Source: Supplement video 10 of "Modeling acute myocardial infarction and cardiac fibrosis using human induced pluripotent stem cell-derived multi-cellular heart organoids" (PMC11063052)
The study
The authors grow two kinds of organoid from human induced pluripotent stem cells: cardiac organoids (COs), mostly cardiomyocytes, and multicellular heart organoids (HOs), with cardiomyocytes, fibroblasts and endothelial cells. They expose both to chemically induced ischemia or ischemia-reperfusion (IR) and compare their responses. Ischemia is mimicked with 50 µM cobalt chloride in glucose-depleted medium; reperfusion with medium rich in glucose and calcium for 72 h.

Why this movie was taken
It appears to belong to the real-time calcium transient recordings of COs and HOs under control, ischemia and IR conditions. The caption gives only the number; from the order of the files it is most likely HOs after IR, but the organoid type and treatment are not confirmed. Green is presumably calcium fluorescence; the dye is not named in the text available. Single field, no printed labels, clock or scale bar. The paper says beating was analysed over 20 s of calcium fluorescence; the timing of this file is not stated.

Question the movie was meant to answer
Does the green signal in these organoids change over time, and if so where, how often and how regularly?

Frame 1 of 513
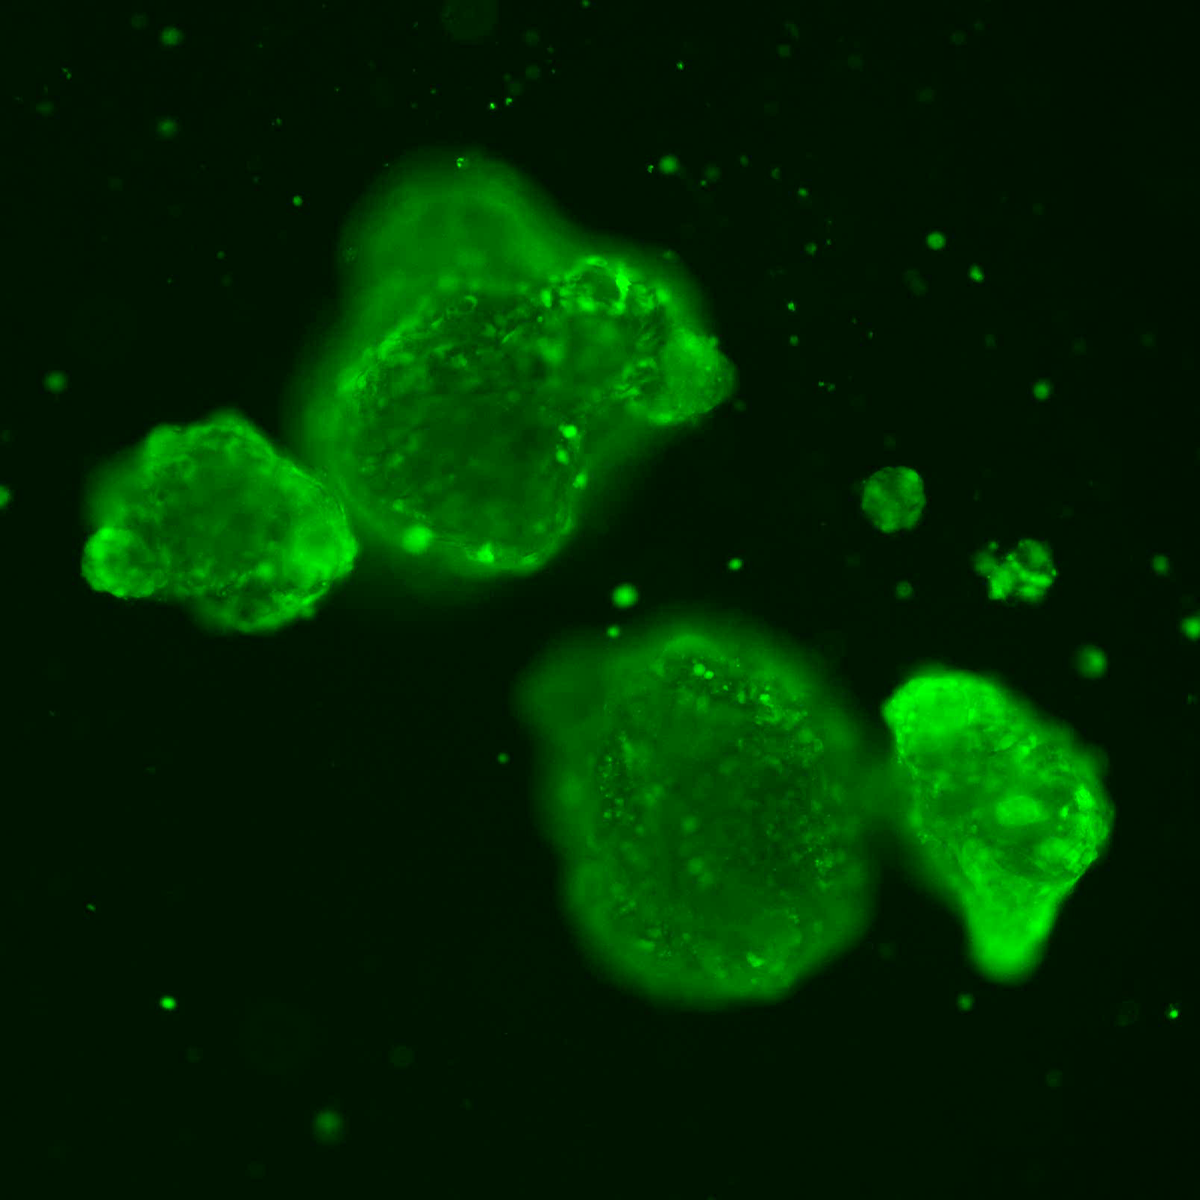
These are human iPSC-derived heart tissues: four large organoids, lying in two pairs, with small cell clusters and single cells or fragments loose around them. In working cardiomyocytes, each action potential opens L-type calcium channels, and the entering calcium triggers a larger release from the sarcoplasmic reticulum through ryanodine receptors. Contraction follows, then SERCA and the sodium-calcium exchanger clear the calcium. Gap junctions spread the excitation, so a coupled organoid should flash as one unit, while fibroblasts and endothelial cells, if present, need not follow each beat. Ischemia-reperfusion can overload cells with calcium and weaken this coupling, so the recording asks whether transients occur, where, and how regularly.

All four organoids carry the presumed calcium indicator, but one frame cannot separate resting calcium from a transient. The smaller organoid of the lower pair is the brightest, especially at its two ends; it could be in mid-transient, hold higher resting calcium, or simply have taken up more dye. Its larger neighbour is dim with bright puncta, and elongated cells line the surface of the largest organoid of the other pair. The puncta and loose cells may reflect damage or shedding, though compartmentalised dye and culture handling are alternatives, and the treatment is unconfirmed.

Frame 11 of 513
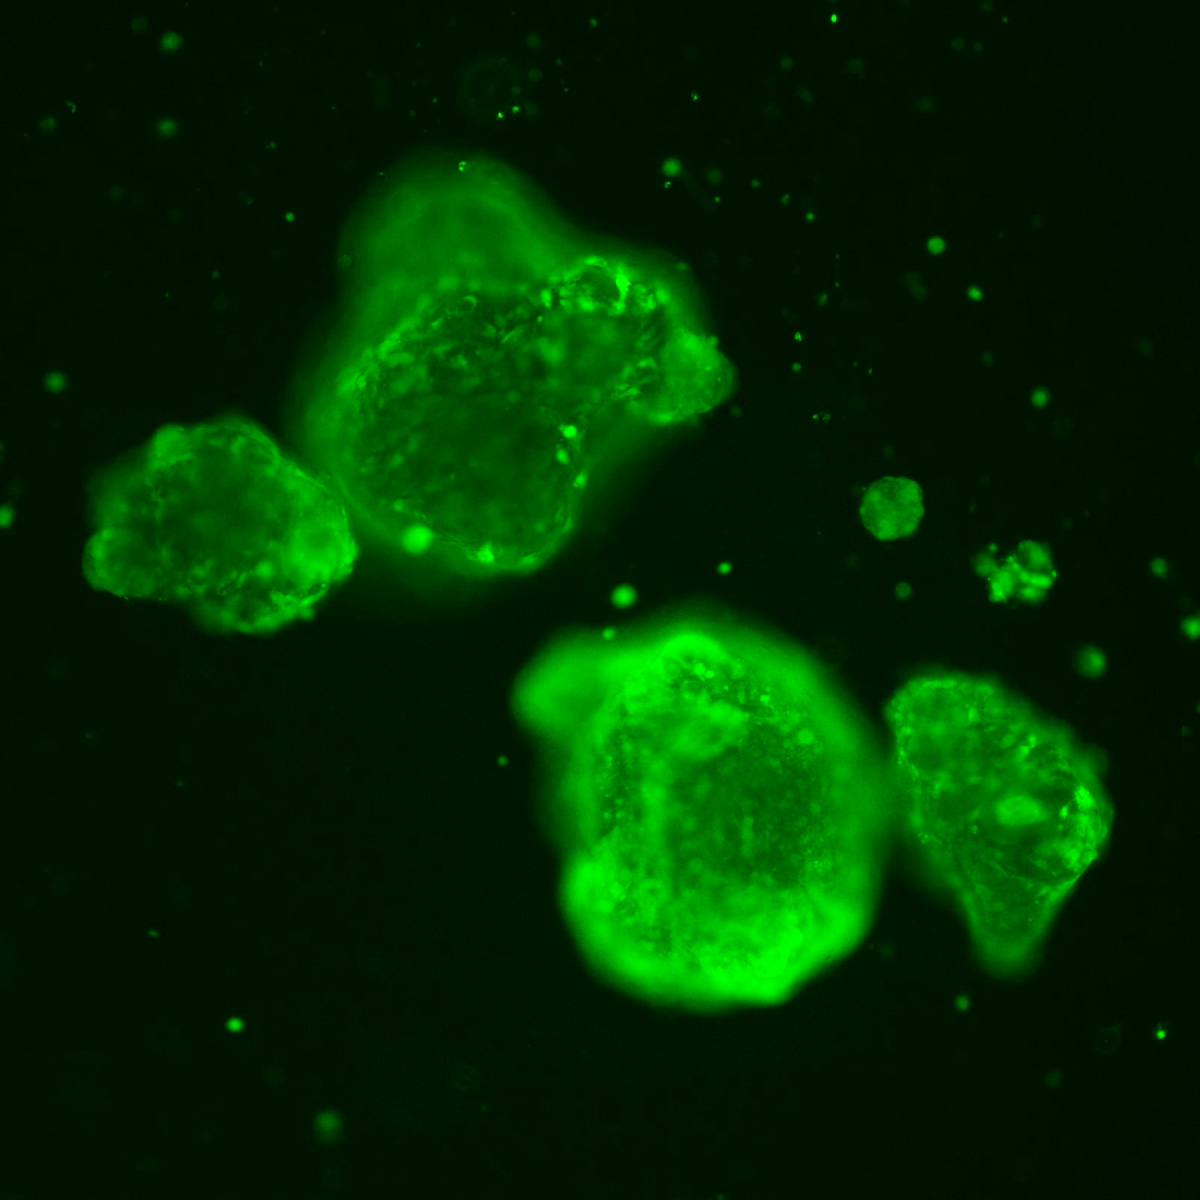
The two organoids of the lower pair are in different phases of their calcium cycles. The smaller one was caught late in a transient: its two ends fade gradually through this interval, as expected when SERCA and the sodium-calcium exchanger clear cytosolic calcium. The first note's alternatives of high resting calcium or heavier dye uptake therefore do not explain most of that brightness, though an oval patch inside stays bright and may be non-cycling cells or trapped dye.

Its larger neighbour stays at rest until about frame 8, then fires. Calcium rises first along the rim farthest from the other pair, and by frame 11 also fills the side lobe, probably as excitation spreads through gap junctions. The centre responds less, perhaps because fewer working cardiomyocytes lie there. Each organoid probably has its own pacemaker, although delayed conduction across their contact remains possible.

In the other pair, the smaller organoid's side lobe dims modestly, suggesting another decaying transient, while the largest organoid shows no clear change.

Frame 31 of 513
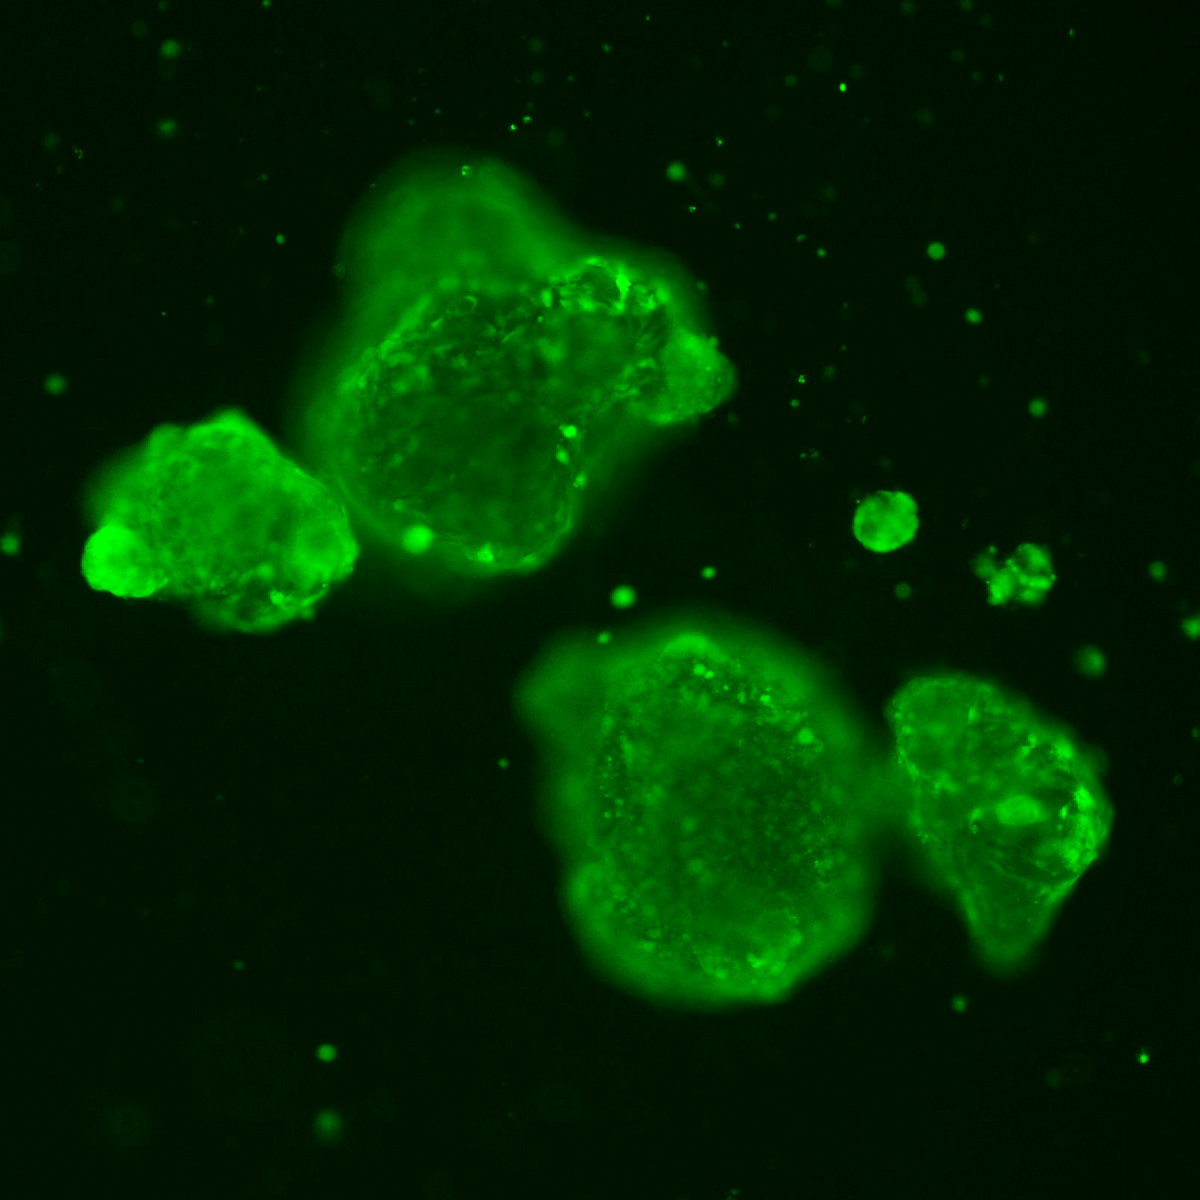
The larger organoid of the lower pair is relaxing from its transient. Its rim and side lobe fade steadily from frame 11 to 31, much more slowly than they rose, which fits a quick release of stored calcium followed by slower clearance. Its puncta stay bright as the tissue around them dims, so they probably hold dye or calcium outside the beating cycle. The smaller organoid touching it stays at rest throughout, so this beat did not cross their contact, whether through poor coupling or refractoriness.

The smaller organoid of the other pair stays quiet until about frame 28, then fires by frame 31. Its lobe farthest from the largest organoid is brightest and its body also lights up, while the end facing that neighbour barely changes; the lobe may lead, but the onset is too fast to show. The largest organoid still does not respond.

The free round cluster brightens by frame 14 and fades little, perhaps its own transient, although it also drifts. Independent pacemakers now look more likely.

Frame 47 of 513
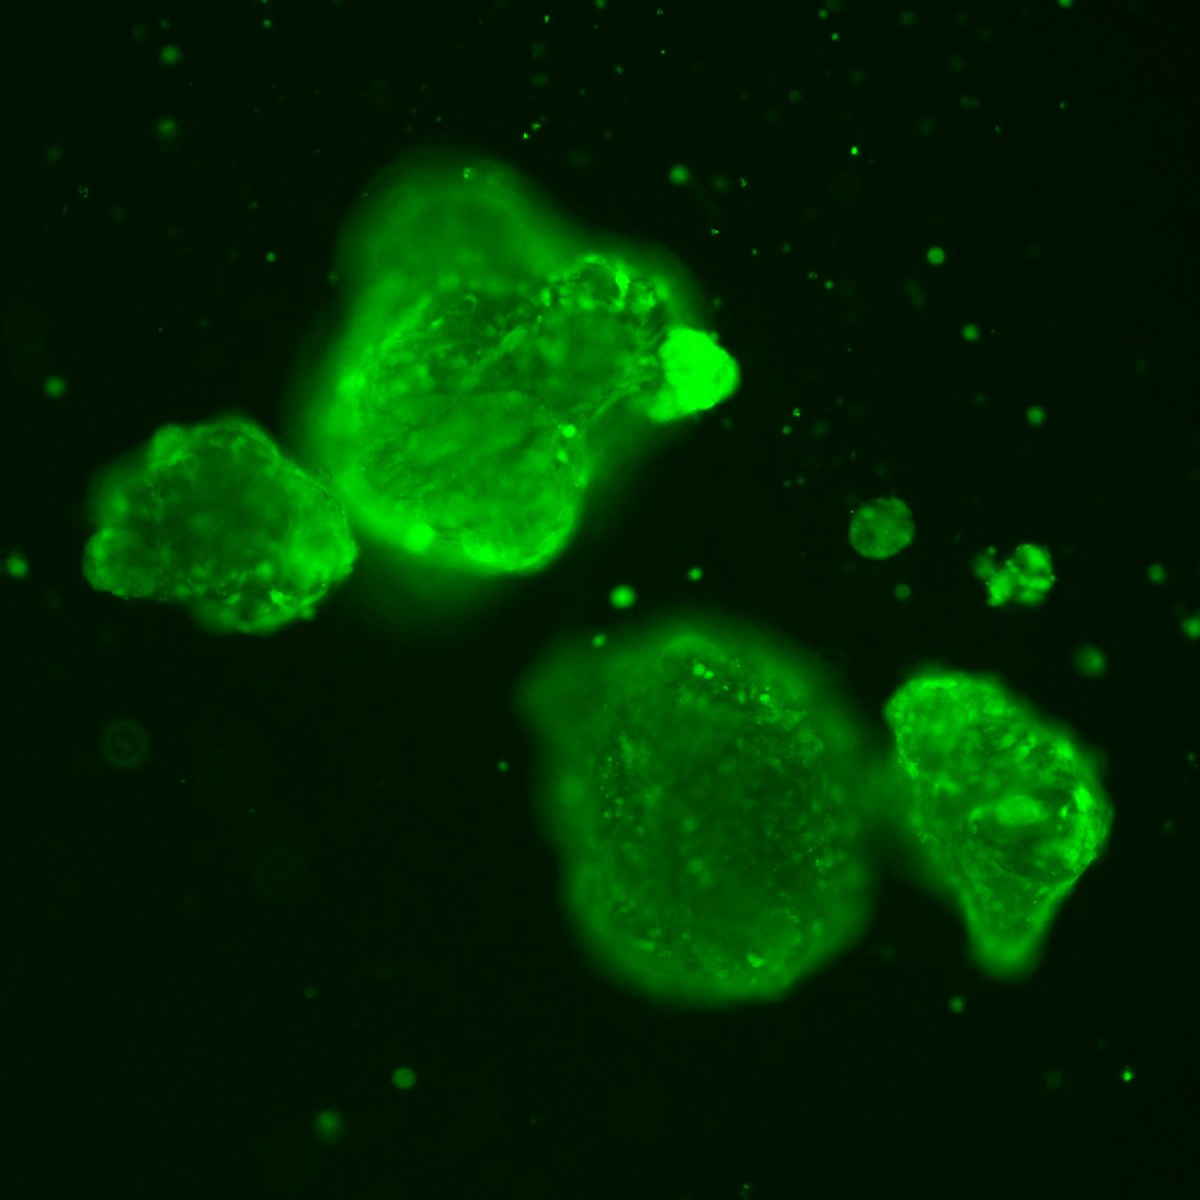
The largest organoid now proves excitable, so its earlier silence was a long rest between beats. Its small side lobe lights up sharply at frame 44 while the main body has barely changed; by frame 47 the body has fired too, most strongly along the margin near its smaller neighbour, and aligned strands stand out within it. The lobe probably holds the pacemaker, with excitation crossing the tissue between them after a short delay, although slower calcium release in the body could look similar. The blurred lobe on the opposite side hardly responds.

The smaller organoid of the lower pair fires again between frames 34 and 36, brightest at the same two ends, then relaxes gradually. Roughly 35 frames or more therefore separate its beats. Its larger neighbour just keeps fading, and the smaller organoid of the other pair has returned to rest and stays there as the largest fires. Both contacts still show no sign of conduction. The free round cluster finally dims, supporting a slow transient of its own.

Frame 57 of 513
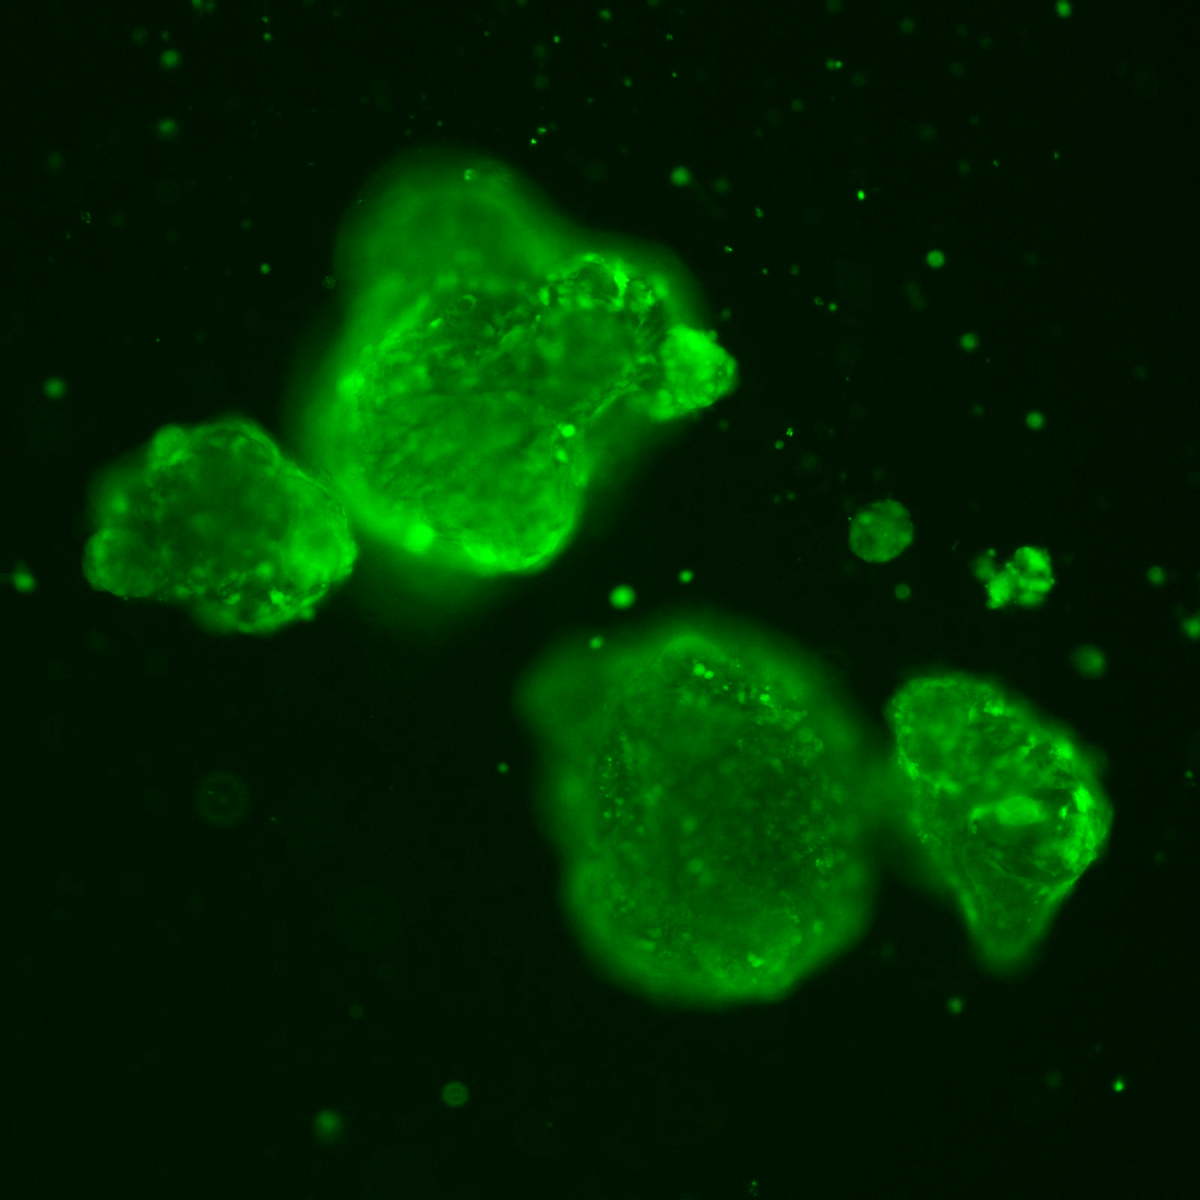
The largest organoid is now clearing the calcium from its beat, and its parts recover at different rates. The side lobe that fired first loses more than half of its rise between frames 47 and 57, so its internal texture reappears, while the body fades only slightly and its margin near the smaller neighbour stays bright. The lobe's head start of a few frames probably explains only part of this; its cardiomyocytes may also remove calcium faster through SERCA and the sodium-calcium exchanger. Its signal was partly saturated near the peak, so its true fall is larger than it looks. The body also contracts: its puncta are drawn aside from about frame 46 and are still displaced at 57.

The smaller organoid of the lower pair keeps relaxing, mainly at its two ends, while its oval patch stays bright, again suggesting material outside the beating cycle. The smaller organoid of the upper pair stays at rest. The larger lower organoid has rested for more than 45 frames since its last upstroke, but at frame 56 the rim farthest from the other pair begins to glow faintly, by roughly a tenth of a full rise, while its side lobe barely changes. This is probably the foot of its next beat, starting where the last one rose first.

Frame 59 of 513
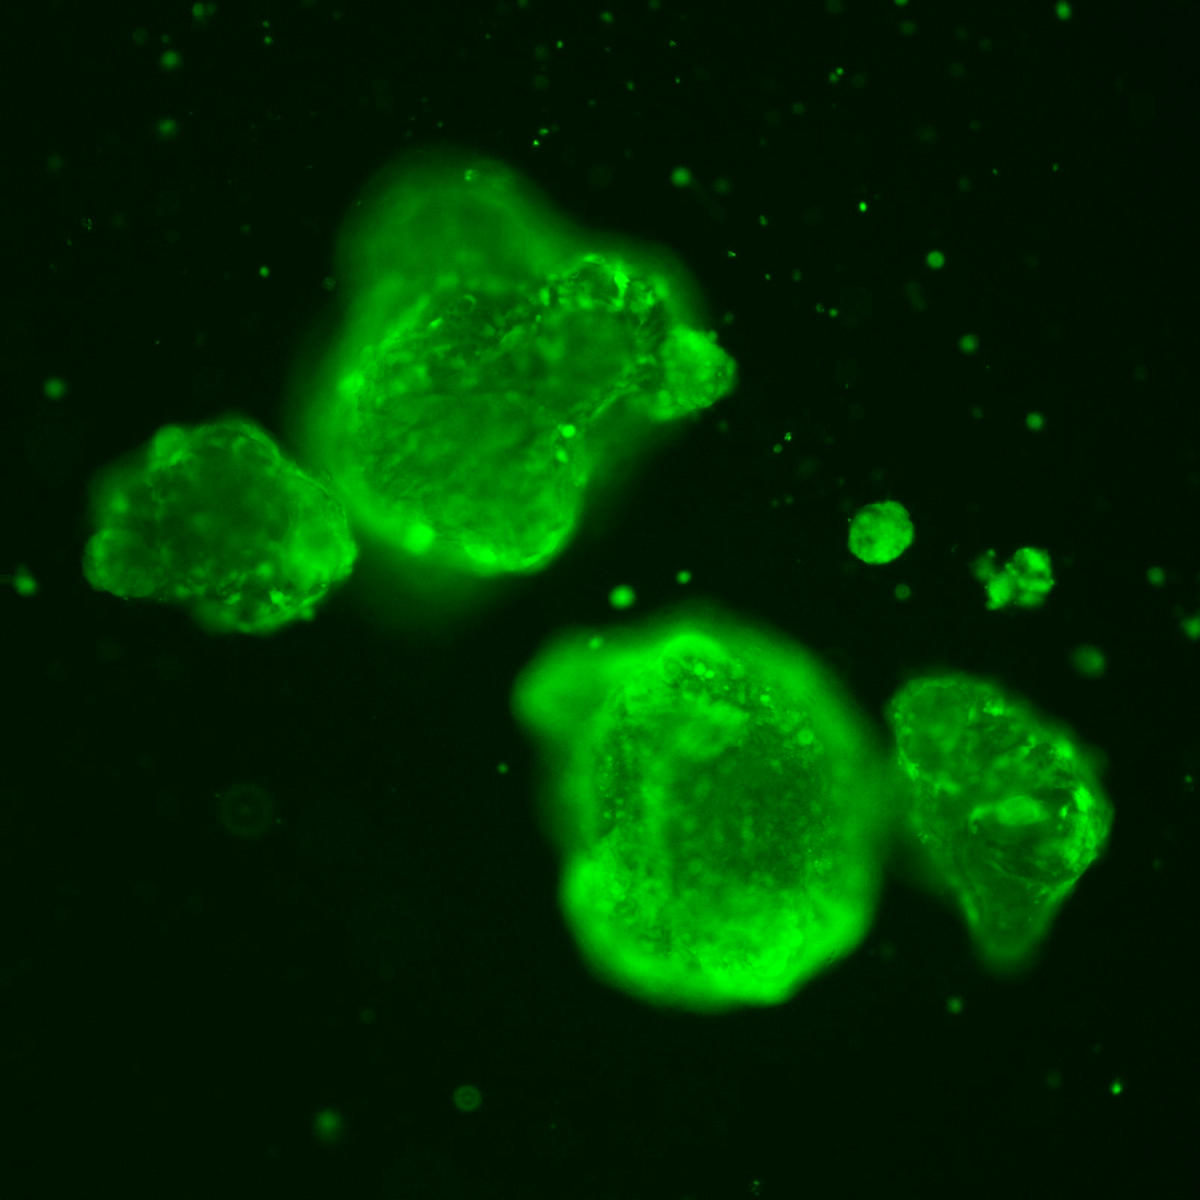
The larger organoid of the lower pair fires its second beat. Its rim, side lobe and lower end all brighten within two frames, as expected when ryanodine receptors release stored calcium almost together across coupled cardiomyocytes. The upstroke comes about 50 frames after the last one, which gives a first estimate of its cycle. The side lobe and rim are both lit by now, but the faint glow at frames 56–57 came first along the rim farthest from the other pair, as in the beat at frame 9, so this organoid's pacemaker probably sits near that rim. A patch beside the centre again responds weakly, supporting a region with few working cardiomyocytes, although deeper tissue out of focus could look similar. Its puncta have barely shifted, so contraction is not yet obvious, perhaps because it lags the calcium rise.

The smaller organoid touching it keeps relaxing, so again no beat has crossed their contact so far. The free round cluster also brightens without drifting much, strengthening the case for its own transients. It fired near this organoid's last beat too, but the two are separated, so the match is probably coincidence.

